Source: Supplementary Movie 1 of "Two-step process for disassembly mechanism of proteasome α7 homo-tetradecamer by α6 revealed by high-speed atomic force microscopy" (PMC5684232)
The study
The authors use high-speed atomic force microscopy (HS-AFM) to watch single complexes of human 20S proteasome subunits in buffer. Purified recombinant α7 self-assembles into a homo-tetradecamer, a double ring of two stacked seven-subunit rings. The wider study asks how α7 complexes interact with another subunit, α6.

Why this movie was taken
It follows wild-type α7 as it arrives on the substrate, mica coated with 3-aminopropyltriethoxysilane (APTES-mica). α7 double rings were added to the observation buffer during imaging; no α6 is described for this experiment. There are no cells and no fluorescent labels: this is a single-panel tapping-mode topography map in false colour, dark brown for the low background and brighter orange for taller features. Acquired at 1 frame per second and played in real time; each image is repeated over several video frames. The opening title card shows a 10 nm scale bar; the field is roughly 40 nm wide judging from that bar. No clock is visible in the frames supplied.

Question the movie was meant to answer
What happens to α7 particles when they land on APTES-mica, and do their number, shape, height or position change over time?

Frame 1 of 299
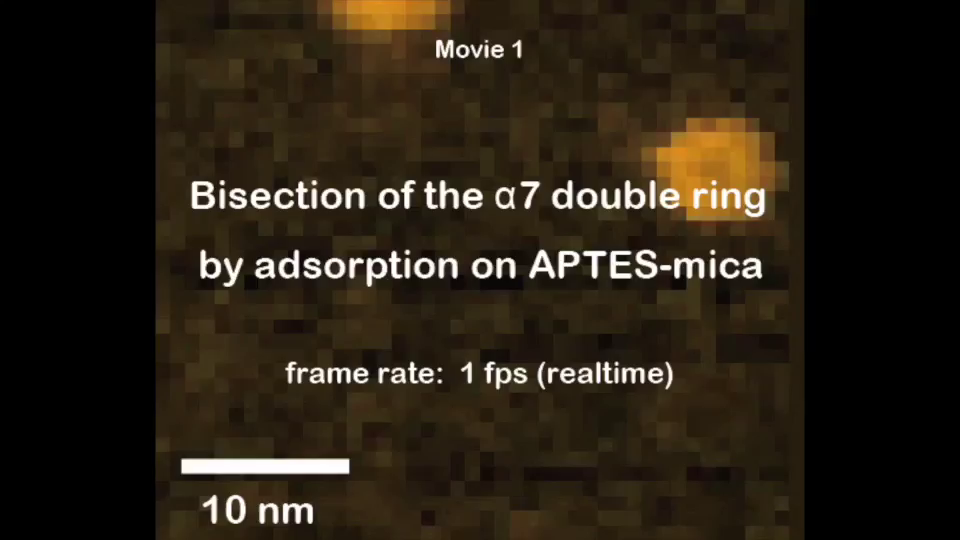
The system is a protein assembly outside any cell: α7, one of seven different α subunits that normally form each outer ring of the human 20S proteasome, where the α rings gate substrate entry and provide a platform for assembling the β rings. Without its partners, recombinant α7 makes a ring of seven copies of itself, and two such rings stack into a tetradecamer held together by non-covalent contacts between the helices that would otherwise meet the β ring (PMC4677347). In buffer, the APTES coating should offer protonated amines that probably capture acidic patches on the protein. The experiment asks whether the double ring survives that capture. The title announces bisection, but a single image cannot show it; the evidence would be one tall particle giving way to two lower ones, or losing about half its height.

Two α7 particles already sit on otherwise bare substrate, one cut off by the field edge and the other compact and roughly 7–8 nm across by the scale bar. An α ring lying flat should be about 11 nm wide, a tip normally widens a protein rather than narrowing it, and α7 rings in the study's other movies measure about 11–12 nm by their own bars. The bar here probably understates lengths by about a third, so relative sizes are safer than absolute ones. No central pore is resolved. Their similar topographic signal suggests similar heights, but without a height scale I cannot tell single rings from double rings. The empty surface leaves room for further particles to land.

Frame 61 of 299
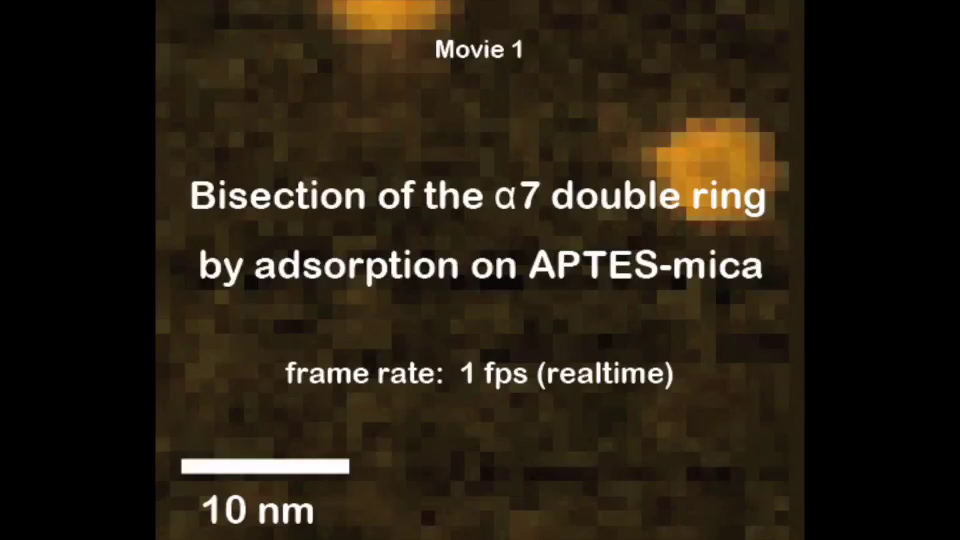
The α7 particles show no change, but this says nothing yet about how firmly they are held. Even the fine height noise of the bare APTES-mica repeats exactly, so this is a single scan held behind the title rather than successive observations. Freshly scanned protein would show at least some fluctuation from one pass to the next, even if it were tightly bound.

The two particles' immobility here is therefore not evidence that the amine coating has pinned them, and the lack of new arrivals does not measure how fast α7 lands from solution. Whether these two are intact double rings or already single rings also remains open. The real test begins once the scans advance: a newly landed particle's height and neighbours over the following seconds should show whether its two rings stay stacked.

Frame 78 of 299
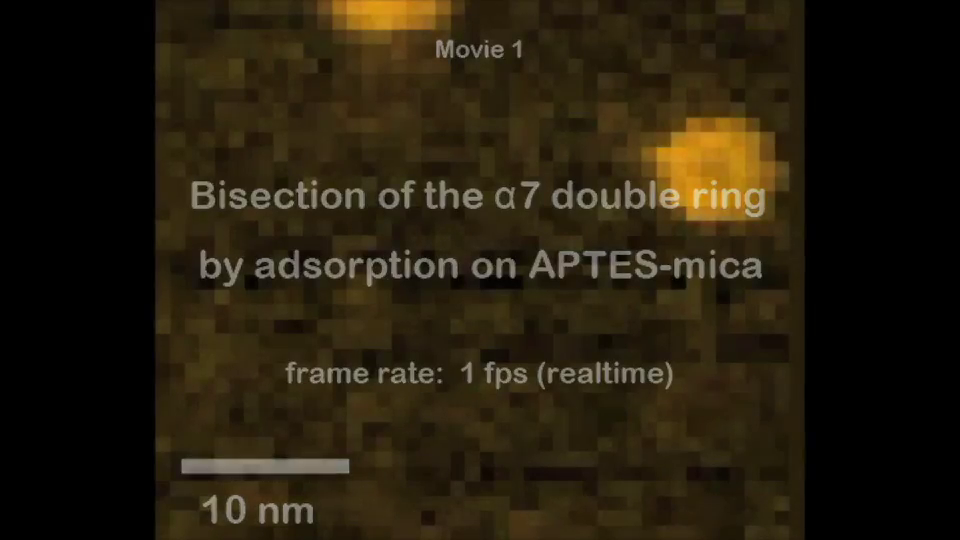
The two α7 particles still show no change. Both look slightly taller now, but the bare APTES-mica brightens with them while keeping its noise pattern, so this is the title fading off the same held scan. The brightening is not a gain in height, and no second ring has been added to either particle.

With the overlay thinning, the fully visible particle shows a hint of a slightly lower centre inside a higher rim. That would suit a seven-subunit ring lying flat with its axis upright, the pose in which a stacked pair would expose one ring to solution and press the other against the amines. The dip is only a few pixels wide and comes from one scan, so it could be noise. Even if real, it would suggest orientation without saying whether one ring or two lie beneath. Arrival and splitting remain untested.

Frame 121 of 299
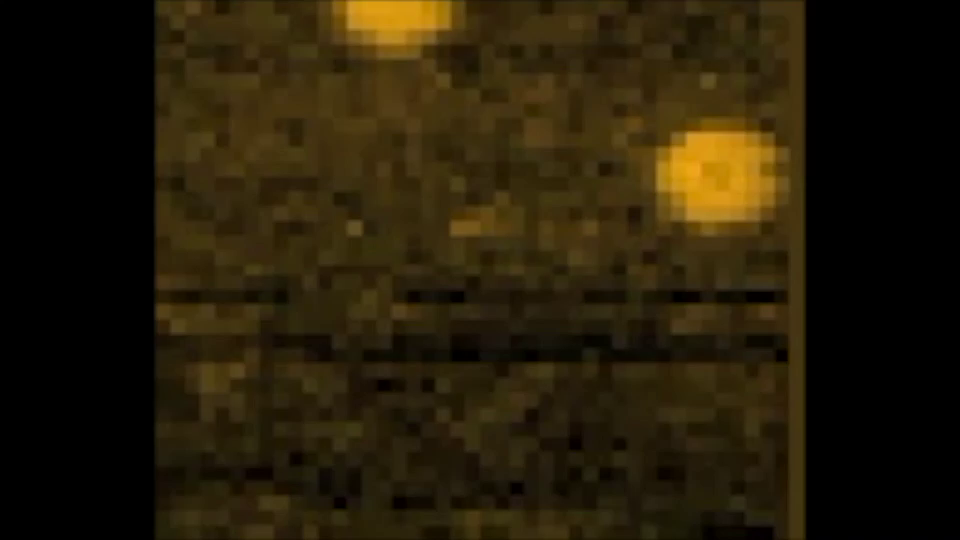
The two α7 particles now prove to be genuinely held on the APTES-mica: the scans have started to advance, the substrate noise differs from one to the next, and both proteins remain where they were. Their small displacement is in the same direction, so it is more likely stage drift than sliding. Many amine contacts across a broad protein face would explain this hold, although the movie does not show the charges.

The fully visible particle again has a slightly lower centre within a rounder, higher rim. Its recurrence in a new scan strengthens the reading of a ring lying flat, with its pore facing the tip. The particle neither loses about half its height nor gains a lower neighbour, so no splitting is seen.

A tiny raised spot beside it lasts for one scan and is gone by the next, while a faint low patch appears elsewhere. Each is far smaller than a ring; they could be protein briefly touching down or scan noise, so I would not count either as an arrival.

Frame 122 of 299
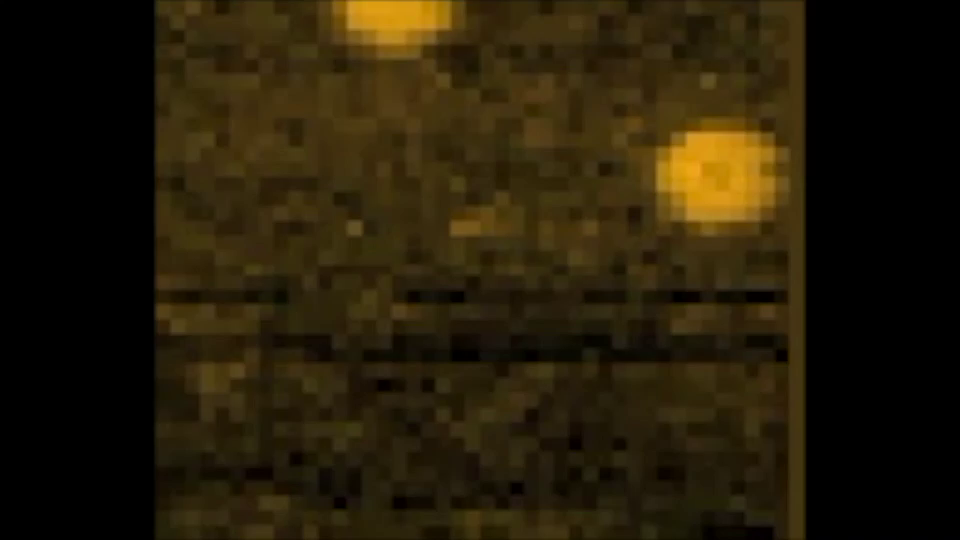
The α7 particles and the substrate around them are unchanged because this is the same one-second scan shown again: even the fine height noise on the APTES-mica repeats. The interval therefore gives no new evidence about attachment, ring stacking or arrival. In particular, the barely raised patch on the open substrate has not been confirmed as bound protein just because it is still there, and the shallow central dip in the fully visible α7 particle has not been seen a further time.

A landing double ring would probably be captured within a small fraction of a scan, so α7 could go from absent to fully bound between one scan and the next. The next independent scan will be the informative one. If the patch is an α7 complex coming to rest, it should grow to the height and width of its neighbours, whereas noise or a brief contact should vanish.

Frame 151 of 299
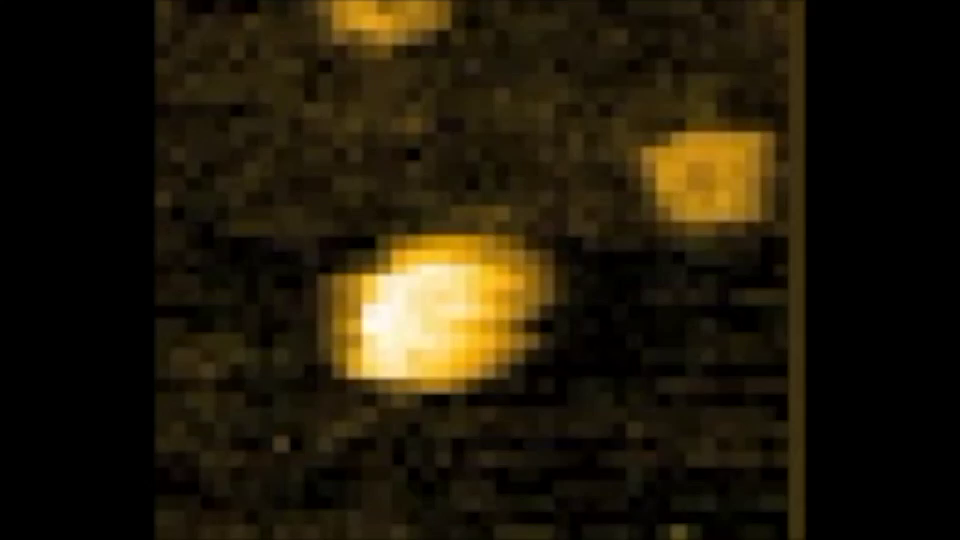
A third α7 complex has landed from solution on previously bare APTES-mica, and it stands clearly taller than the two residents. The simplest reading is an intact double ring beside particles that are already single rings. Without a height scale I cannot confirm a two-to-one ratio, and a small aggregate could also be this tall.

The newcomer is about 14 by 10 nm, elongated, and highest along one side, with no pore resolved. That suits a stacked pair lying tilted or still rocking on few amine contacts, although motion during the one-second scan, or the tip losing contact on the far slope, could also stretch it and fray its lower edge. It is not yet two separate rings, so splitting remains unseen.

The residents stay put, and the complete one keeps its central dip in this new scan, supporting a flat ring. Their slight dimming accompanies a darker background, so it need not mean lost height.

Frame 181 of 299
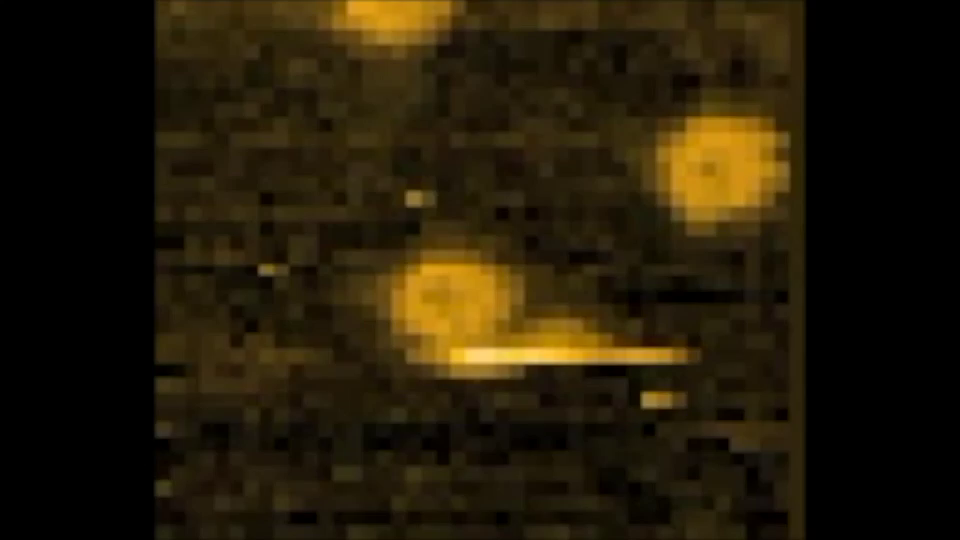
The tall α7 newcomer appears to have come apart between its two stacked rings. Within about one scan, its footprint holds a round particle roughly 8 nm across, with a central dip and a topographic signal matching the residents. A large aggregate would not readily leave a remnant so like them, so the double-ring reading is stronger.

Its partner is probably the low shoulder beside it, but the shoulder is cut off by a tall streak confined to one scan line and is missing beyond it. Something moved while the tip passed, perhaps the freed ring sliding, rocking or lifting off; a second settled ring is not yet shown.

The likely explanation is that contacts within each seven-subunit ring outlast those between rings, while the amines hold the lower ring. Spontaneous separation is unlikely, because α7 double rings in solution exchanged no detectable rings over 14 h (PMC4677347). Surface binding could weaken the stack, but tip force could also help separate it. If the remnant is one ring, the residents are probably single rings too, since it has dropped to their level while their own signal has not changed.

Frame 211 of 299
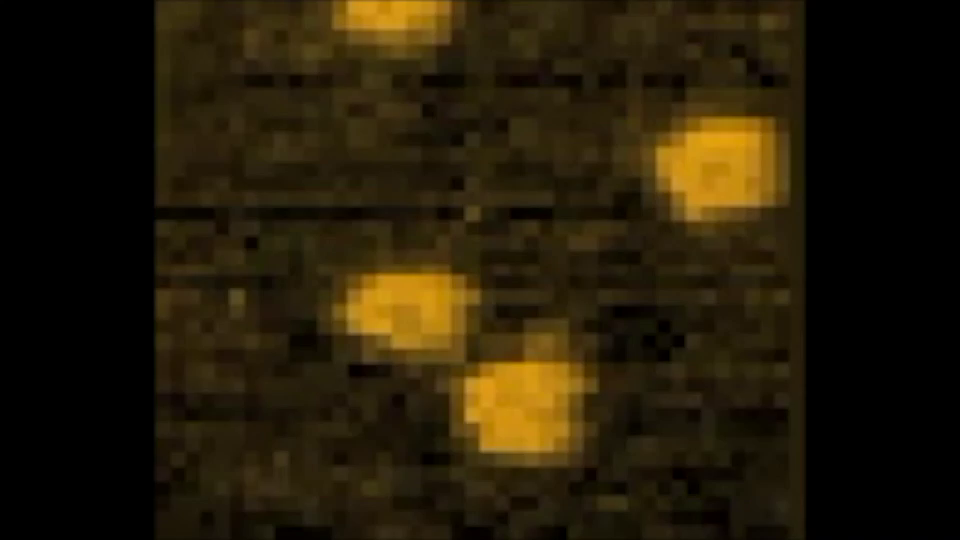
The α7 double ring has now separated into two single rings, both held on the APTES-mica. Where one tall complex landed, two lower particles sit side by side, about 9 nm between centres by the scale bar, each matching the topographic signal of the residents. Two flat rings of about 11 nm could not lie that close without overlapping, so the bar probably understates this distance as it does the ring width; by ratio the centres are about one and a quarter ring widths apart. One tall particle becoming two lower ones is what splitting between stacked rings predicts. An independent arrival beside it cannot be excluded, but would be a coincidence. The freed ring therefore probably did not lift off; the previous scan likely caught it sliding or tipping down onto free amines.

The ring that had seemed settled has shifted about 3 nm away from its partner while the residents stayed put, so it is not yet firmly anchored. Its abruptly shortened outline probably reflects movement during the scan rather than lost subunits. The other ring looks whole, suggesting that the ring-to-ring interface gives way first. New amine contacts may pay for the lost stacking contacts, with tip force possibly helping.

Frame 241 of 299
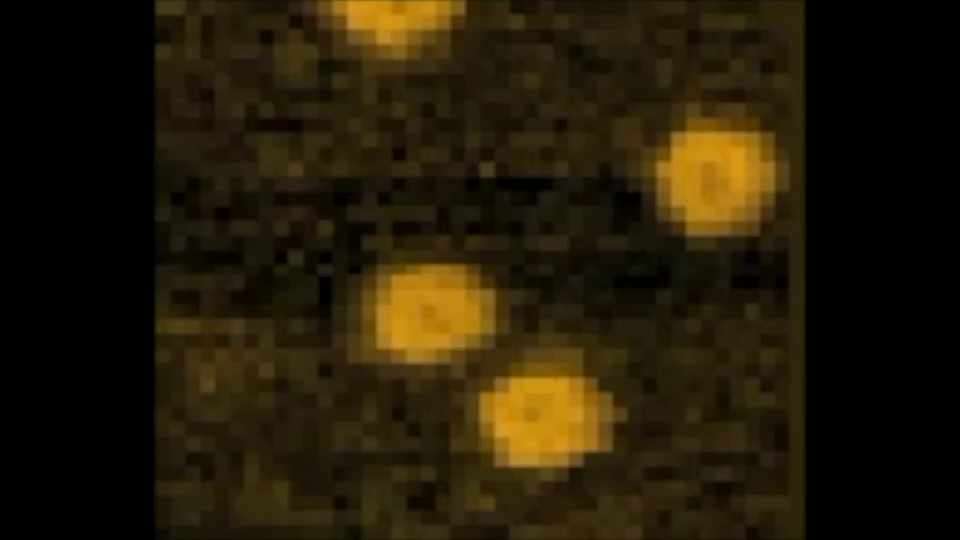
The two α7 rings from the split stack persist as separate, complete rings on the APTES-mica, so the separation has now outlasted one more scan. The one whose outline was cut short has regained a round, 7–8 nm profile, which supports movement under the tip rather than lost subunits. It shows a central dip like that of the fully visible resident; its partner's dip is barely above the noise. All the particles give similar topographic signals. This suits flat seven-subunit rings with their pores facing the tip, and no tall stack re-forms.

Relative to the residents, both new rings shifted about 1.4 nm in roughly the same direction, keeping a spacing of about 9 nm. For the ring left in the original footprint, this takes back about half of the move it made one scan earlier, so it looks more like rocking around a few contacts than a steady drift apart. Both probably still have fewer or weaker amine contacts than the residents. Lateral force from the tip could nudge both, or lingering edge-to-edge contact could make them move together. Uneven drift within the scan is a third possibility, because the residents lie earlier in the raster; one step cannot distinguish these. The residents' smaller shared displacement is probably drift.

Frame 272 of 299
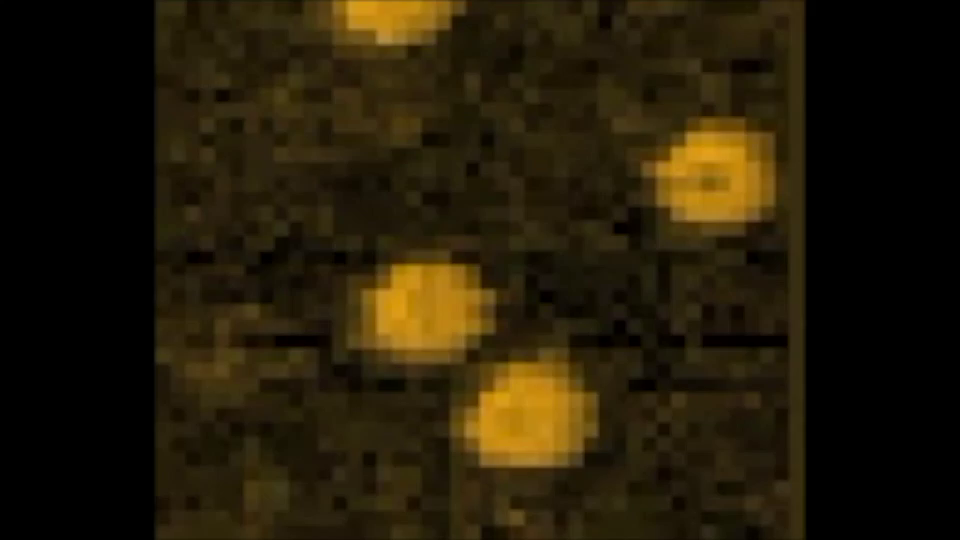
The two α7 rings released by the split remain separate and low on the APTES-mica in another new scan, with no re-stacking, loss or new arrival. Separation now looks like a lasting state, consistent with amine contacts on each ring replacing the contacts that once held the pair together.

Both rings appear to be settling. Relative to the residents, one is almost still and the other has moved no more than about 1 nm, roughly one image pixel. Their spacing remains about 9 nm, so this step does not repeat the larger shared shift seen before and gives little support to a lasting edge-to-edge link.

The complete resident now shows its clearest central depression, surrounded by a continuous rim, which strengthens the flat-ring reading. The split rings show only weak, uneven dips. They may still be rocking, or may expose a different face, but tip variation between scans could also explain this, and individual subunits are not resolved.

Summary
Human α7, without its partner subunits, forms seven-membered rings that stack in pairs through non-covalent contacts. Amines on APTES-mica probably capture these complexes through acidic patches. Two low α7 particles were already bound. The opening is one held scan, so it carries no kinetics; once scans advanced (from frame 91), both stayed put.

By frame 151, within about one 1 s scan, a much taller complex had landed, best read as a tilted double ring. By frame 181, about 1 s later, its footprint held a low, ring-sized particle and the edge of a second. By frame 211, about 2 s after the tall complex was first seen, two low particles lay side by side, matching the residents. They remained separate through frame 272, about 4 s after that first view, moving a few nanometres and then nearly settling. Surface contacts probably replaced the ring-to-ring contacts, while each ring stayed whole. In solution the stack is durable, with no detectable ring exchange in 14 h (PMC4677347), so adsorption or scanning force, or both, must have tipped the balance.

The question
On APTES-mica, an arriving α7 double ring splits within about two seconds into two single rings, and both stay bound. Particle number goes from two to three on landing (frame 151), then to four (frame 211). The tall, elongated newcomer becomes two low, rounded particles, one shifting about 3 nm and then partly back before both nearly settle (frames 241 and 272). The residents keep their number, place and similar signal.

The movie answers partly: the sequence is clear, but it is one event. No height scale confirms halving, the separation falls between scans, and an independent arrival is unlikely but not excluded. The scale bar probably understates lengths by about a third, since rings measure 7–8 nm here but about 11–12 nm in the study's other movies. Nor can it show whether adsorption alone is sufficient, because the tip was always present. In another movie of the study, a stack lying on its side wobbles yet stays paired through about 20 s of scanning, so a tip does not always split a stack; that orientation differs and its substrate is not stated, so it is not a matched control.

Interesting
First, the freed ring is captured beside its partner, about one and a quarter ring widths between centres, rather than lost to solution. It may slide or hinge over while still touching its partner: frozen α7 double rings include forms offset by 11 Å and forms open by about 40° (PMC8123668). I am moderately confident of the capture, but not of the path. Faster scanning at several tip forces could resolve it and test the tip's role.

Second, the two new rings shifted about 1.4 nm together between frames 211 and 241, but no such shift recurred in the next step. Weak edge-to-edge contact is possible; tip pushing or uneven drift within the scan is equally plausible. Confidence is low. Many split pairs, scanned in different directions and compared with unrelated neighbours, would separate these.

Third, the resident shows a clear central depression at frame 272, while the split rings show only weak dips. The two rings of a symmetric stack meet by the same inner face. If the stack landed flat, the ring left behind would show its inner face; its partner would show the outer face if it slid off, but the inner face too if it flipped over. They may simply still be rocking. Confidence is low, because tip sharpness varies. Face-specific tags or antibodies, with higher-resolution scans, could identify the exposed face.

